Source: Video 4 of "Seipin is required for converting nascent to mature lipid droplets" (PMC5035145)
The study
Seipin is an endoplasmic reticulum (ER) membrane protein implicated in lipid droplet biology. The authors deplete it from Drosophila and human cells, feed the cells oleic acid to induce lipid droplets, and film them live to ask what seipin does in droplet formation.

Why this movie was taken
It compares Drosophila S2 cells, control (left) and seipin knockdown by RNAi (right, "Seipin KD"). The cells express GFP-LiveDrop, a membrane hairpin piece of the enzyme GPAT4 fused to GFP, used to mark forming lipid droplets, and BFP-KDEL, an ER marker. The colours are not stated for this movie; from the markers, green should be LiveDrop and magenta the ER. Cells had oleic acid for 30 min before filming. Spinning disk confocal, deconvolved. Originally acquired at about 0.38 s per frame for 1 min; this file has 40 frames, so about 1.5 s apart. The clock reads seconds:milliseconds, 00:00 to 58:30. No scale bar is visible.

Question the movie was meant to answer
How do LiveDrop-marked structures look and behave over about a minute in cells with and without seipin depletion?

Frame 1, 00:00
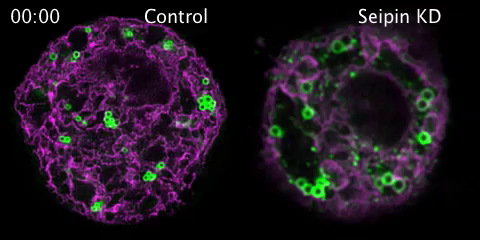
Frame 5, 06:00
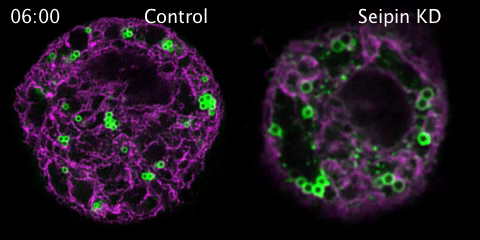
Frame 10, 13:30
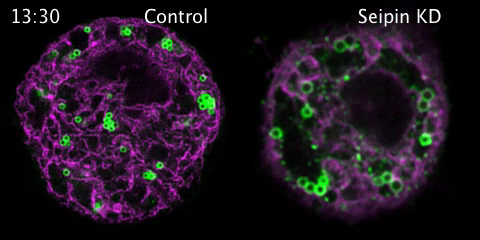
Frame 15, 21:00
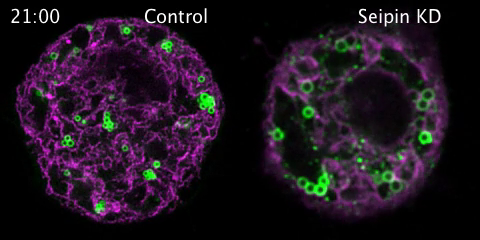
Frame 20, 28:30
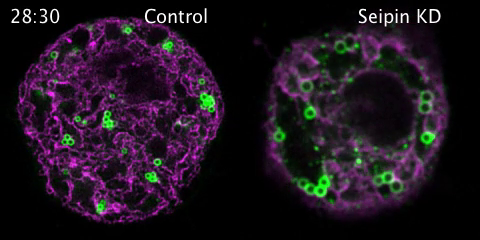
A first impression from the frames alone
Rounded KDEL outlines without LiveDrop might be ER around droplets that LiveDrop does not reach. Frames: ER forms several closed, rounded outlines as large as or larger than the LiveDrop rings. Their interiors are dark and they have no LiveDrop rim. They persist all minute, and at least one LiveDrop ring sits directly against one. The notes propose ER around other organelles or altered sheets. Another possibility is that some are oil bodies with no ER bridge able to deliver the hairpin protein. If so, LiveDrop undercounts oil in depleted cells. Vacuoles, mitochondria or endolysosomes remain at least as likely.

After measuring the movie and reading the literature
Rounded ER outlines are probably not hidden oil
In one seipin-depleted fly cell, seven shapes are outlined by the endoplasmic reticulum, at least six of them without the droplet marker, but most are irregular and partly filled, so nothing here supports the idea that they are oil the marker missed, although no fat dye was used in this film to settle it.

The deciding test, a neutral-lipid dye in this same cell, cannot be run, so the contents of the outlines are unknown. What can be asked is whether they resemble droplets that LiveDrop fails to reach.

The outlines are real. Seven of seven persist through the minute in one knockdown cell, and six of six scored lack LiveDrop enrichment, while three of three known droplets show it. But five of seven hold more ER signal, relative to their rims, than any of five droplets, and five of six scored are elongated or irregular. Oil should be round and exclude a luminal ER marker. This suggests folded ER sheets, or ER around other organelles. Three measurements weaken that: D and F overlap droplets in filling, most outlines have a sector nearly as dark as a droplet lumen, and one of three droplets failed the shape control because it touched a neighbour.

Two darker bodies among the lower droplet groups are better oil candidates. They are droplet-sized, fairly round and darker than lumens. Large ER-free gaps are about equally dark, and a partial LiveDrop rim cannot be excluded. They remain undecided.

Video 1 has the dye this movie lacks, in one control and one other knockdown cell. In four frames, 34 of 34 bright BODIPY detections inside the knockdown cell carried LiveDrop, while three of three outside it did not. A ratio test over all frames found 2 of 438, one outside the cell and one lasting a single frame, but it missed other extracellular spots and is weaker. Holes in the LiveDrop-labelled ER, 56 in the knockdown and 57 in the control over eight frames, held at most a tenth or so of droplet BODIPY. Dim BODIPY bodies are mostly not LiveDrop-poor, 9 of 39, so they say little about vacuoles. Repeated detections are not independent droplets.

LiveDrop-free ER-bounded spaces also occur in the control half of this movie; focus and scale prevent a rate comparison. The authors' blind scoring found no ER difference.

Fig. 2D prints this cell without marking the outlines, and the text says LiveDrop marks all new droplets. Fig. 4, also LiveDrop in S2 knockdown cells, was left unopened. The mechanism is published: in seipin-knockout human cells some droplets receive no LiveDrop. In fly cells, seipin loss instead lets late cargo enter early.

Verdict: outlines partly as described, oil reading not supported, general idea known. I put non-oil compartments or ER folds at 0.8 for most of the seven, in this cell only.

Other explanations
1. Some of the 7 outlines are oil LiveDrop cannot reach. For: 6 of 6 lack a rim; D is roundest and fairly dark; some droplets in seipin-knockout human cells receive no LiveDrop. Against: 5 of 7 too filled. In Video 1, in four sampled frames, 34 of 34 BODIPY-bright detections inside the KD cell had LiveDrop of at least 102 grey levels, while 3 of 3 outside the cell had 4-5, a positive control. In all frames 2 of 438 KD-side and 2 of 613 WT-side detections fell below ratio 1.5, one KD one being extracellular and the other a single-frame detection at frame 24. That ratio test is weak: it failed to flag the extracellular spots at frames 51 and 61 because their surround is near zero. Detections are repeated over time, not independent droplets. About 0.08 for any outline.
2. The 2 dark bodies are unlabelled oil. For: droplet-sized, darker than lumens, fairly round (eccentricity 0.59, 0.70; solidity 0.91, 0.92), in droplet groups. Against: possible partial LiveDrop rim; equally dark ER-free gaps exist (10); no dye. About 0.15 for at least one.
3. Seipin loss alters ER sheets. For: this KD cell looks coarser. Against: blind scoring of about 45 cells per genotype found no difference; one cell; focus differs. About 0.1.
4. Focus or deconvolution alone. Can soften and fill outlines; persistence over 40 frames argues against it as sole cause. About 0.05.
5. Mitochondria in some outlines: not separable here; within the best explanation.

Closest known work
PMC13278972 (opened by passages), nearest: in seipin-knockout human cells, released SBP-LiveDrop reaches some droplets while others receive none after 30 min, read as lost ER-droplet bridges. Same: the proposed mechanism and the same hairpin. Differs: human cells, overnight oleate, synchronised release, droplets visible independently. What is left as new: only whether this occurs in fly cells at 30 min of oleate, which this movie does not show.
PMC9481466 (opened by passages): Drosophila cells; LiveDrop enters during formation, and seipin depletion lets late cargo enter early; points away from general loss of access.
PMC9935593 (opened by passages): review; seipin at ER-droplet contacts and in protein trafficking; cites Salo et al. 2016, not opened.
PMC5035145 (source, opened by passages): same cell.
PMC3913038 (abstract only): Arf1/COPI enables ER connection for targeting of TG-synthesis enzymes.

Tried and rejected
Outlines as unlabelled droplets: profiles, darkest point, shape, rim LiveDrop; not favoured for 5 of 7, open for D and F. BODIPY-bright/LiveDrop-poor bodies in Video 1: no stable one inside the cell; the ratio test in a check proved insensitive where surround is dark, so the absolute levels in a check carry the argument. BODIPY in ER holes: only the four highest medians per frame were printed. Vacuoles as the source of BODIPY-dim bodies: only 9 of 39 detections are LiveDrop-poor, so I no longer use these bodies as strong support, beyond one WT example filling an ER hole (BODIPY 24 against droplet 211). Hand-picked KD dim-blob coordinates in a check were poor and dropped. Area variation as a sign of shape change: rejected, since droplets vary more. J and K dropped (J not a stable object, K a gap). First script failed. Videos 3, 12 and 13 cannot test it.

